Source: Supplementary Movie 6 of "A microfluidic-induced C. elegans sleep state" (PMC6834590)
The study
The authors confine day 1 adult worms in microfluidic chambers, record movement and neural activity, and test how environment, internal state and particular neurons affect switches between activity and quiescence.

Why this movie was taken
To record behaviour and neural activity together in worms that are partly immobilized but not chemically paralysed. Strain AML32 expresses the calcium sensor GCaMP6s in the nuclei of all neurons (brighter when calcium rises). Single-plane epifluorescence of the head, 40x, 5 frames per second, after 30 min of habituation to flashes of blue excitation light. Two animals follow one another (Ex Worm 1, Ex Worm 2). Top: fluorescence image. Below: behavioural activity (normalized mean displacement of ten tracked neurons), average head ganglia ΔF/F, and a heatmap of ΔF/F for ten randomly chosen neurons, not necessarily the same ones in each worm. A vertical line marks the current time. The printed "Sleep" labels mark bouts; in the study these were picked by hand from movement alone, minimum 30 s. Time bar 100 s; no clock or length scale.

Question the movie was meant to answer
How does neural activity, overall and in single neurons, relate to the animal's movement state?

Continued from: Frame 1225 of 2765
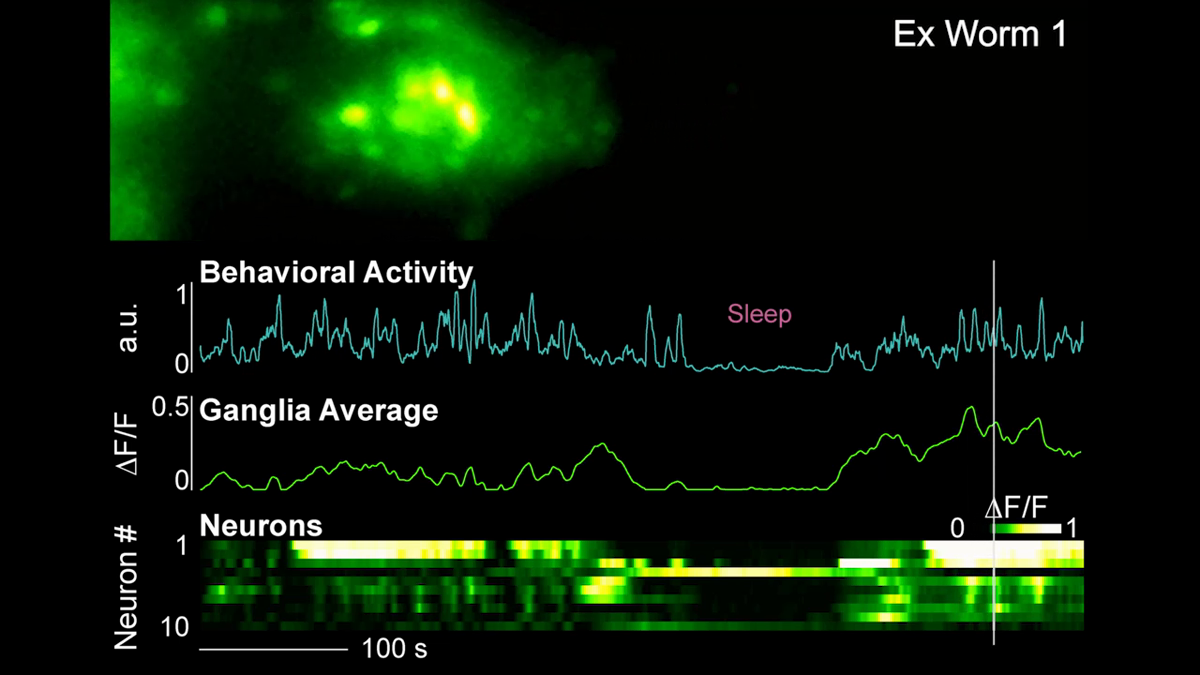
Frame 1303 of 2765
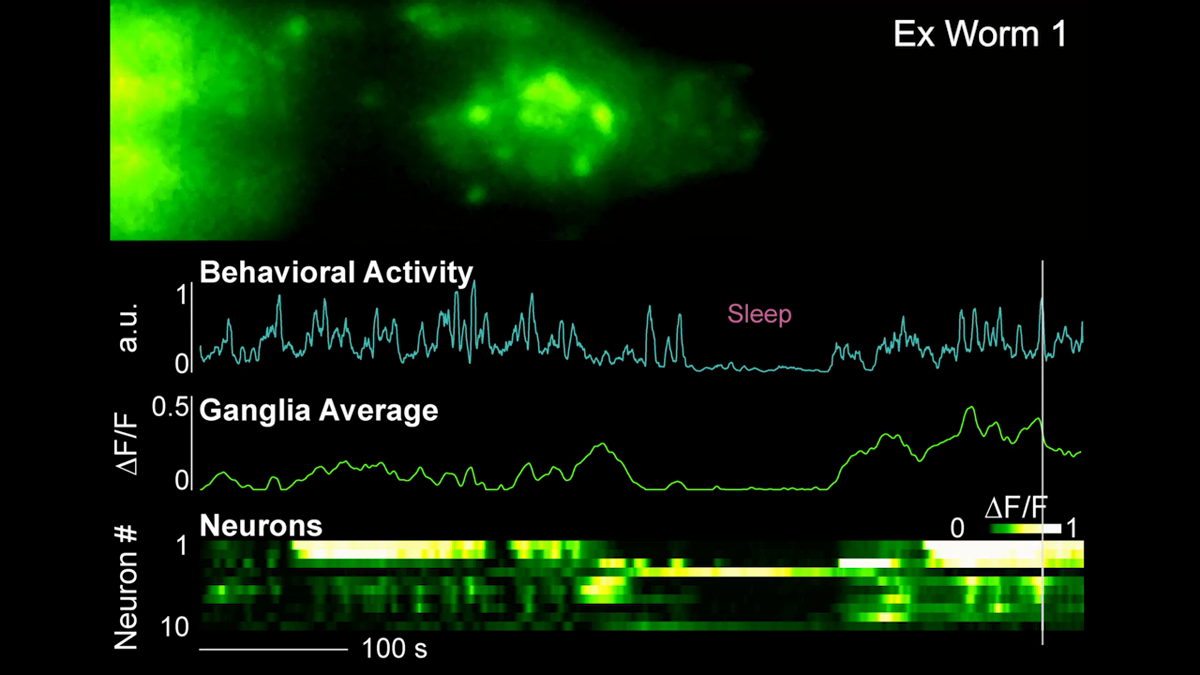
The awake worm runs another advance–withdraw–advance cycle, and its head ganglia again gain activity while the head is held back and lose it as the head goes forward. Over about 33 s by the time bar, the head pushes out, stays extended, retracts within roughly 5 s, then stays withdrawn for about 11 s before a fast advance at a strong displacement peak. The ganglia average dips to about 0.25 with the first extension, then climbs to nearly 0.4.

Part of that climb comes while the head barely moves, so the transient central cells probably follow a maintained backward drive or posture rather than movement speed. Two nuclei on the opposite side of the ganglia also appear late in the hold and remain visible after the advance. They were visible at the activity peaks near 270 and 520 s too, when the same middle heatmap rows were high, so they may belong to this group, although a recurring head roll into focus would look alike.

During the last advance the front and rear nuclei dim and the top heatmap neurons come off saturation, the first to about two thirds of the scale and the second to about half. The awake state thus persists but weakens, if the shift in focus is not responsible.

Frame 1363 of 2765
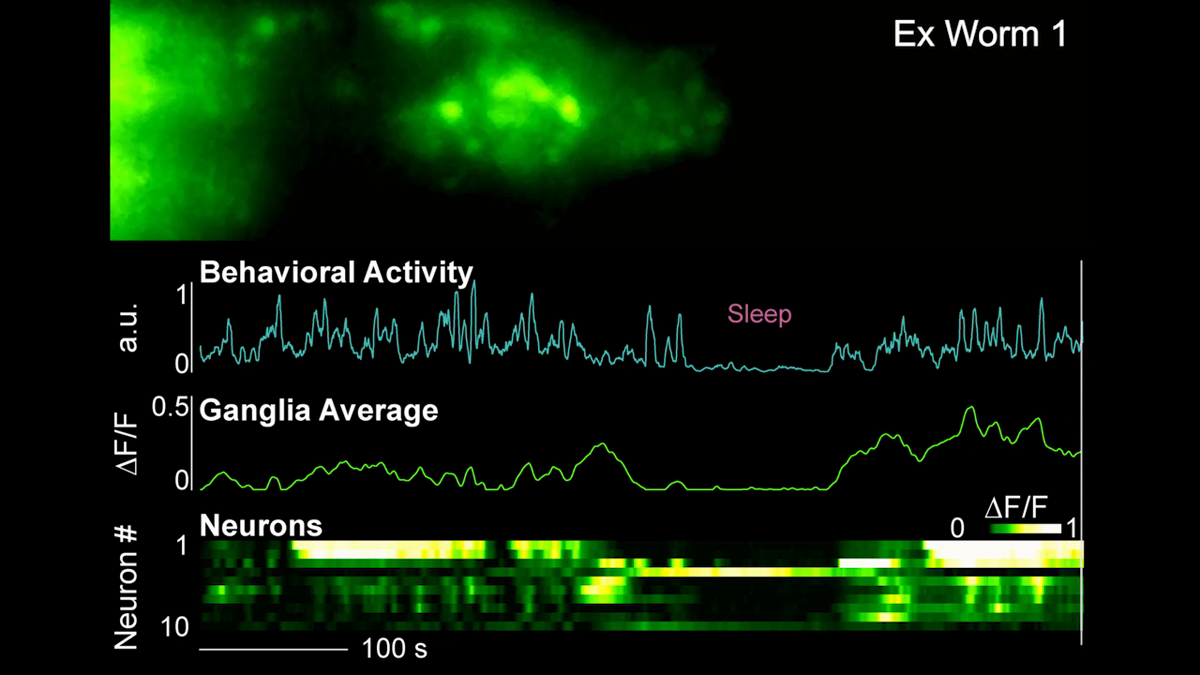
The worm's head ganglia settle to a lower level of activity while the animal stays awake and its front-and-rear pair stays active. Over about 27 s, the last stretch of this animal's recording, the ganglia average falls within a few seconds to about 0.22, then drifts to 0.2. The middle heatmap rows dim. The top neuron holds at about two thirds of the scale, and the second is somewhat lower, rising during the first withdrawal.

The head keeps cycling: it withdraws over about 9 s, advances over the next 9 s, then draws back again, with moderate displacement. Neither withdrawal produces the large rise in average seen in recent cycles. Withdrawal alone therefore does not recruit the transient central group, which weakens a simple posture or stretch-feedback account; stronger or longer-held withdrawal may be needed. The two nuclei on the opposite side fade and stay faint through the movements, through falling calcium or head roll.

The front nucleus looks dimmer when the head is extended and brighter as it retracts, while the top heatmap neuron barely changes. If they are the same cell, those swings come mostly from focus or crowding, and the state itself is steady.

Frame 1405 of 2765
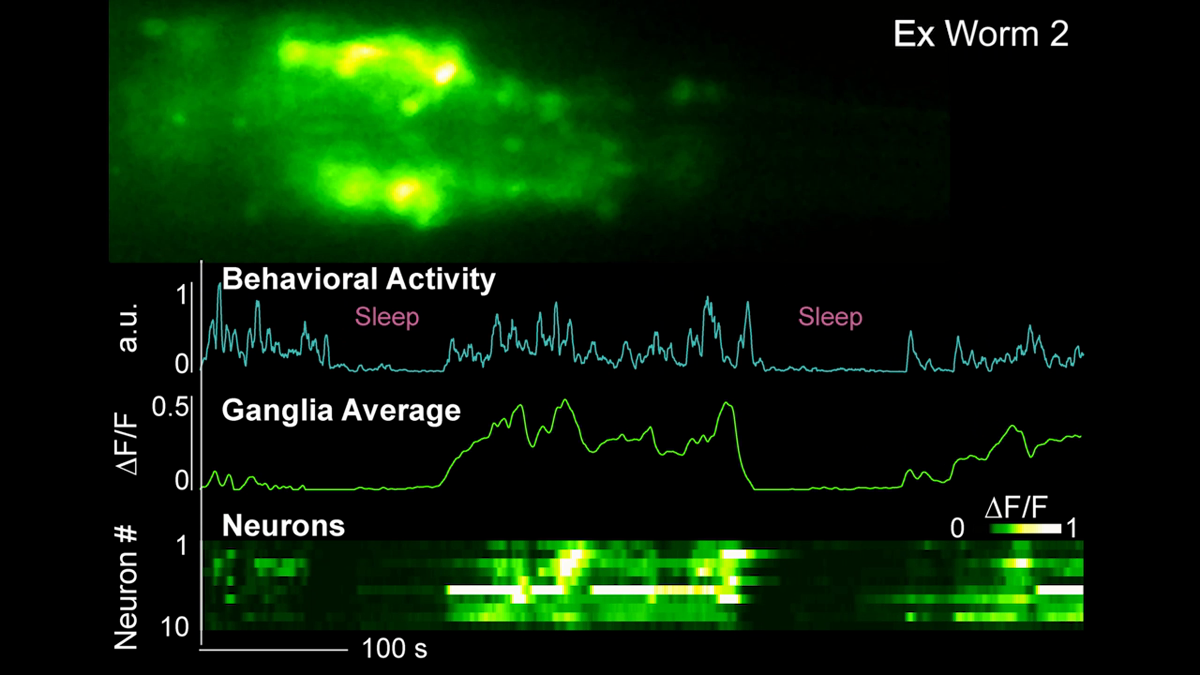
The recording now passes to a second worm, so nothing here continues the first animal's activity. At time zero this worm is in a momentary lull within an active period: displacement is near zero but strong bursts follow within seconds. Its head neurons form two clusters flanking a dimmer middle, probably the pharynx, with smaller nuclei toward the nose. Several nuclei, especially one at the front of one cluster, look bright although average ΔF/F and all sampled neurons read near zero. That brightness could reflect expression and focus, but it could equally be activity hidden by the choice of baseline, so a near-zero trace here is not proof of silence.

The full traces show two labelled bouts, about 85–165 s and 375–475 s. The ganglia average stays below roughly 0.1 before the first, but drops from nearly 0.5 before the second, starting before movement stops. Quiet ganglia thus accompany both bouts, whatever the preceding trace. One sampled neuron jumps to maximal ΔF/F around the first waking, but none stays strongly active throughout either bout; random sampling could have missed a sleep-active cell like the candidate in Worm 1.

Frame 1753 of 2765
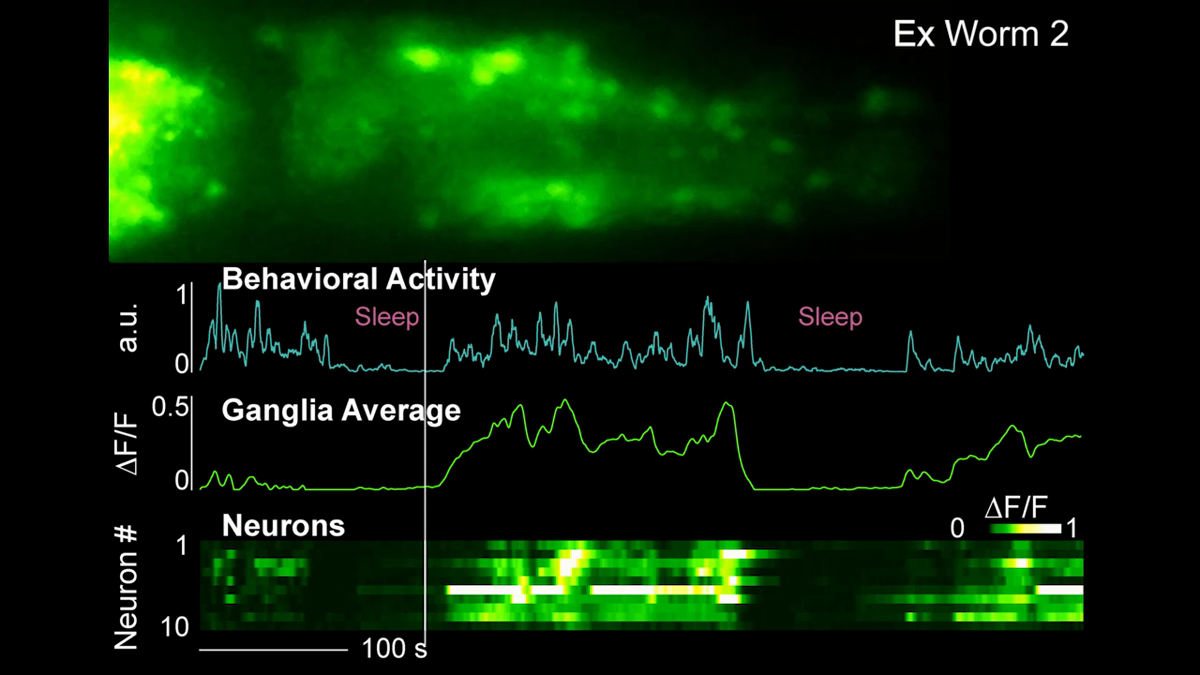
The second worm goes from active movement into its first labelled sleep bout, and its ganglia begin to quiet before the movement ends. For about 70 s displacement bursts repeatedly while the printed ganglia average reaches only about 0.1, with brief flickers in a few sampled neurons. The ganglia themselves glow clearly more in this period than during the bout, much more than that small ΔF/F fall predicts, so the low average may understate awake activity and should not be read as movement with silent ganglia.

The nuclei start to dim at about 65–75 s, while the head is still withdrawn. The head then advances and lengthens from about 77 s: nuclei spread apart along its axis, the probable terminal bulb of the pharynx moves forward, and the gut enters view. The last movement burst comes near 86 s. Quieting thus starts some 15 s before stillness, though reduced crowding and a focus shift probably deepen the later dimming. During sleep the head only creeps slowly forward, which suggests relaxing muscle; forward drive could explain the earlier advance. In larvae the forward-command PVC neurons activate the sleep neuron RIS (PMC7053779), so forward drive and sleep entry may be linked.

One heatmap neuron brightens faintly from about 105 s and stays so, so silencing may be incomplete.

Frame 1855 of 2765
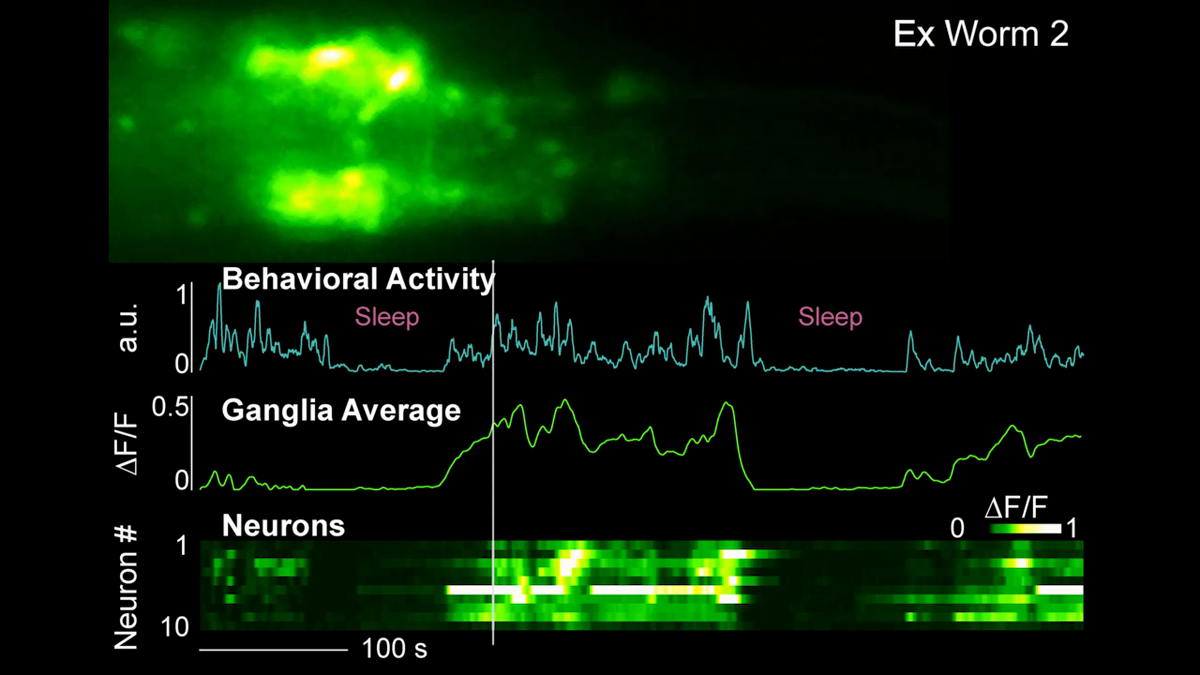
The second worm wakes, and its head ganglia reactivate slightly before or together with movement. Until about 161 s it is still asleep. The ganglia average then lifts off baseline a few seconds before displacement rises at about 166 s; given GCaMP6s lag, this suggests neural arousal comes first. By about 168 s one nucleus at the front of one ganglion has brightened sharply while the head has barely moved, so retraction cannot explain its onset. The heatmap neuron that was faint during sleep jumps to maximum at the same time and could be this cell.

Over the next 30 s the head withdraws, in steps, and the gut leaves view. Both ganglia brighten, lower heatmap neurons join and the average climbs to about 0.35, fitting the staged arousal seen in Worm 1. The nose region shortens most in the last 8 s, as a displacement burst begins, probably through muscle contraction. Crowding of nuclei may exaggerate the later brightening. The same front nucleus was about as bright in this animal's first seconds, so the waking state probably resumes one already in use before sleep. Backward-command neurons remain possible, but the trigger and cell identities are unknown.

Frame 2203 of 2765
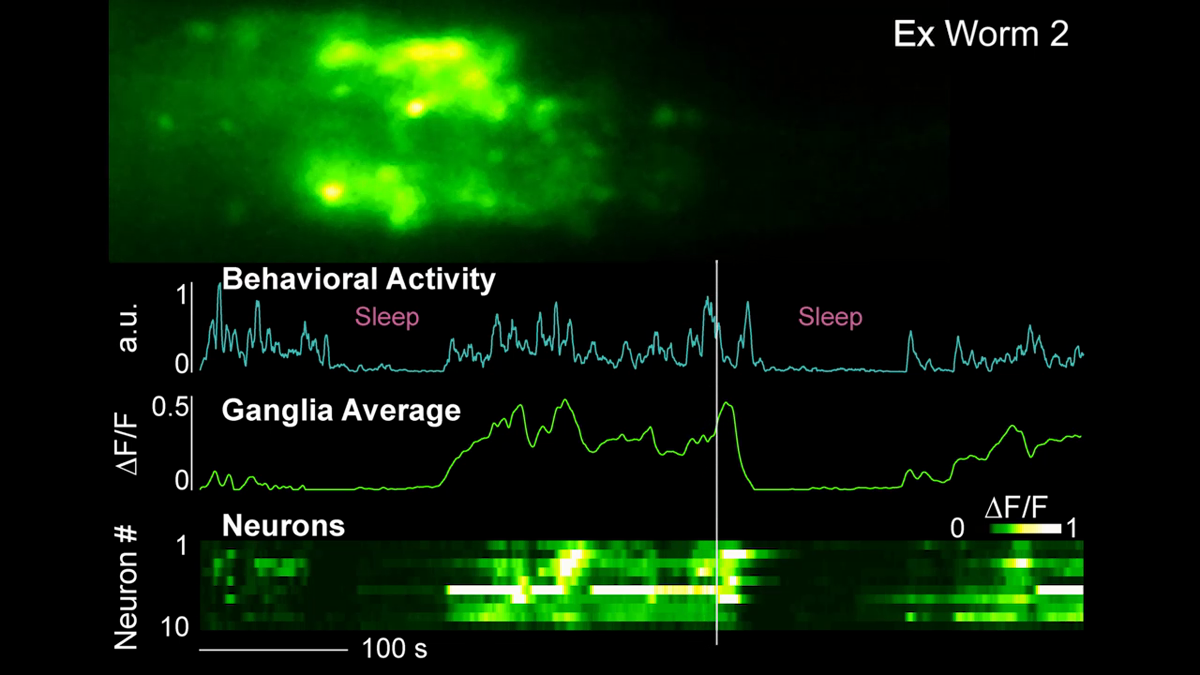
The awake worm shifts activity between head neurons for about 150 s, without winding down gradually toward its next sleep. The ganglia average peaks near 0.45 at about 216 s and at nearly 0.5 near 247 s, around strong movement bursts. At the first peak the waking neuron fades briefly as a neighbouring row flares. At the second, the upper heatmap neurons and small nuclei in front of the ganglia brighten, and the waking neuron falls nearly silent by about 257 s.

The head reaches its furthest awake extension near 260 s, as that broad group fades and the average falls to about 0.2. By about 267 s the waking neuron is returning to near maximum, and the average recovers to about 0.27 with weaker movement. The front nucleus also dims at the broad peak and brightens afterwards, supporting the earlier guess that it is this cell. The groups probably hold alternating awake states, perhaps through mutual inhibition, although they overlap at the handovers.

From about 330 s the head retracts from a moderate extension as displacement and calcium rise. The ganglia change alignment, so head bending or roll may contribute to newly bright nuclei. About 25 s before the labelled sleep, activity is still climbing, which favours a rapid switch into sleep.

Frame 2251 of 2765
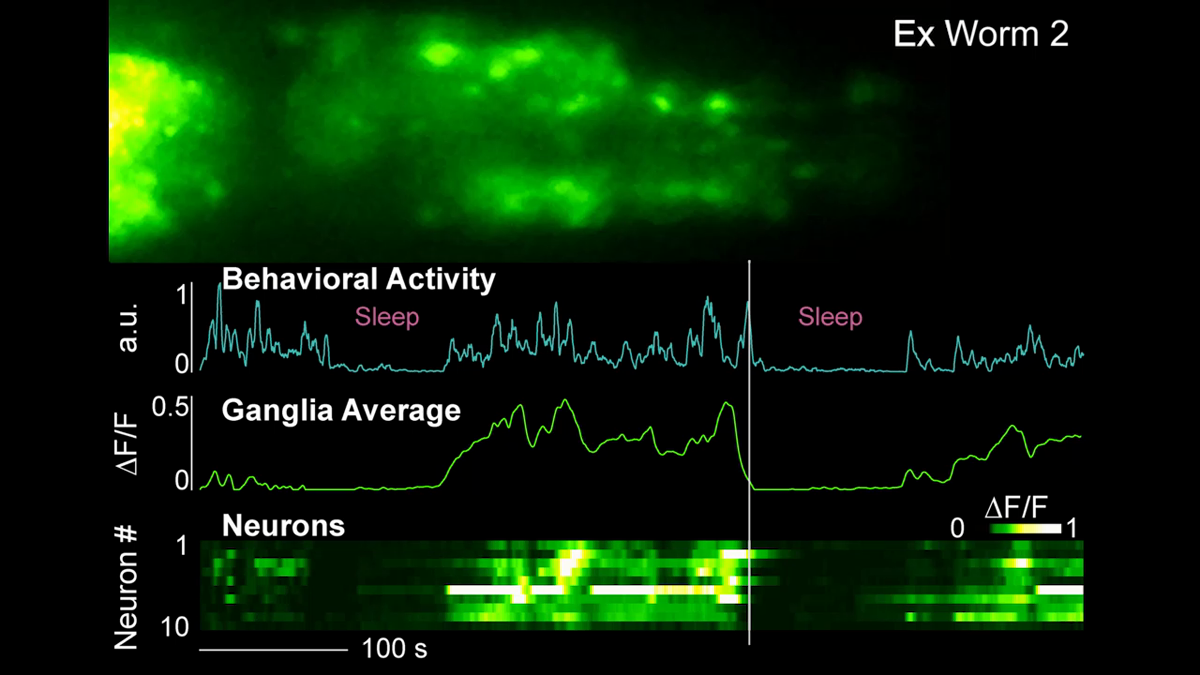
The worm's head ganglia go from near their highest activity to almost silent within about 15 s, while the animal is still making its last movement before the labelled sleep. For the first 10 s or so the head stays withdrawn and nearly still as the ganglia average peaks just under 0.5, so high calcium again does not require fast movement. The average then starts to fall just before the head advances. The advance continues into a strong displacement burst, bringing the gut into view. This supports a rapid switch rather than gradual fatigue, although spreading of the nuclei and focus shifts probably exaggerate the dimming.

The shutdown is staggered. Small nuclei in front of the main ganglia brighten during the hold and remain visible as others dim; they may be the upper heatmap neurons, which stay high after the waking neuron falls silent. They could help end the awake state or simply decay later. As at the first bout, forward extension accompanies ganglion quieting, possibly through loss of backward drive or through forward drive that itself favours sleep.

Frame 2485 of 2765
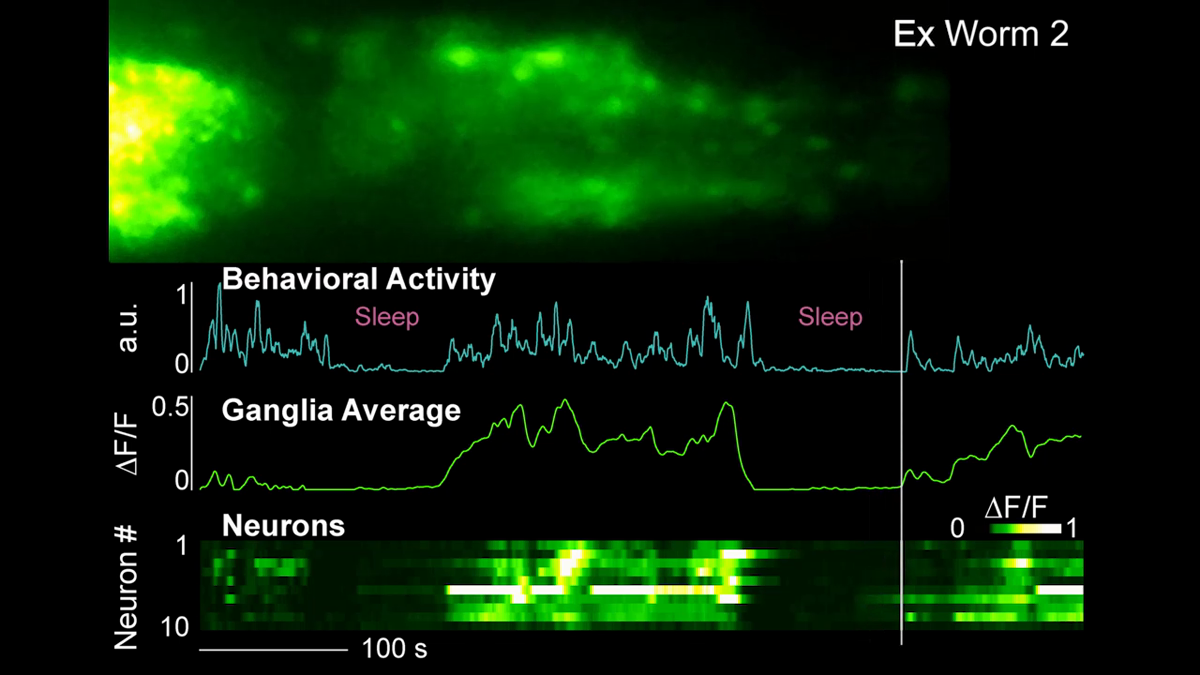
The worm sleeps through its second labelled bout, about 100 s, with its head ganglia almost silent, and is now on the verge of waking. The head finishes its forward extension within the first seconds, the nuclei spacing out along its axis, then holds still. Displacement stays near zero and the ganglia average is flat. The nuclei still visible are therefore probably showing mainly resting sensor brightness.

Shutdown finishes late in a few cells: one upper heatmap neuron fades over roughly the first 15–20 s, as the small nuclei ahead of the ganglia dim. These cells could help start sleep, but their fading argues against a role in maintaining it.

About 30 s before waking, a lower-row sampled neuron begins to brighten faintly while the animal is immobile, and several others creep up even more weakly, including the neuron that led the first waking. Such gradual change may reflect rising arousal, though a slow focus or baseline drift would look similar. The average is just lifting as movement is about to resume, so neither clearly leads.

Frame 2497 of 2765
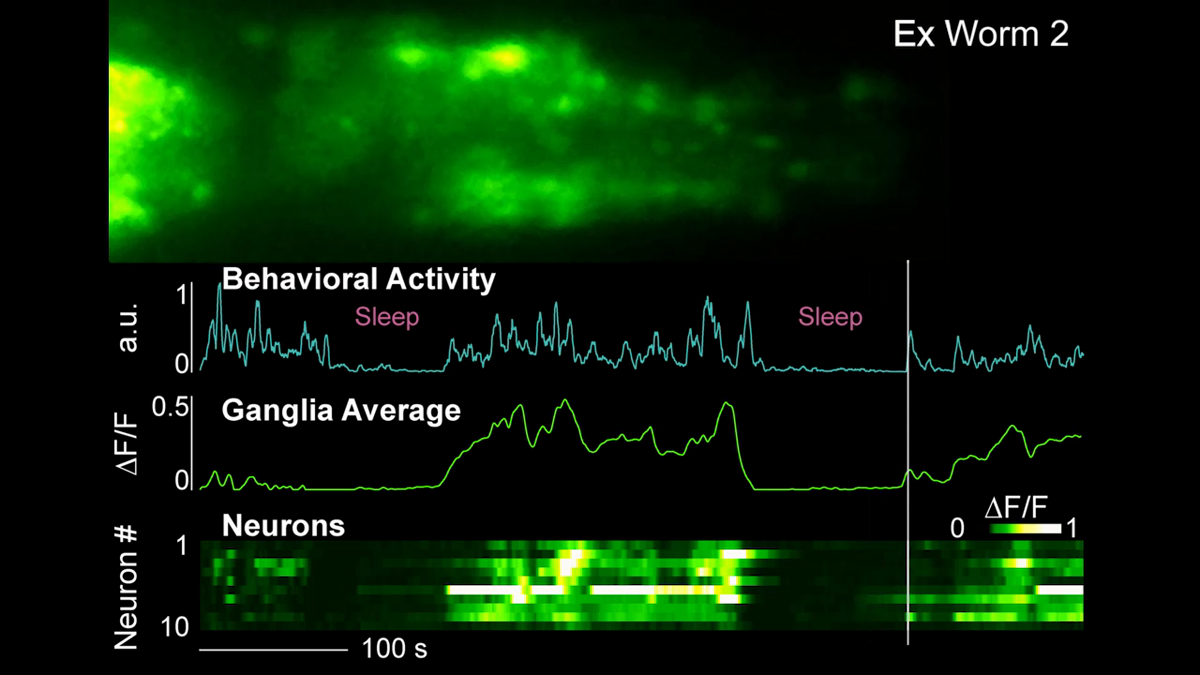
The worm wakes from its second bout by pulling its head back as a unit, while a limited set of head neurons switches on. Over about 5 s the nose, ganglia and front of the gut shift backward by similar amounts, mostly in the first 2 s or so. The pull therefore probably comes from muscle further back along the body, not from local head shortening, so crowding explains little of the brightening.

During the fast pull, one nucleus in a main ganglion brightens sharply and stays bright, while the opposite ganglion brightens more weakly. The heatmap shows mainly lower-row neurons joining, the first waking neuron stays dim, and the average reaches only about 0.1. Arousal can thus begin with little recruitment and different cells, though withdrawal recurs.

The head is already withdrawing while the displacement trace still sits near zero, so its apparent few-second lag behind calcium, including at the first waking, should not be taken as firm evidence that neurons led.

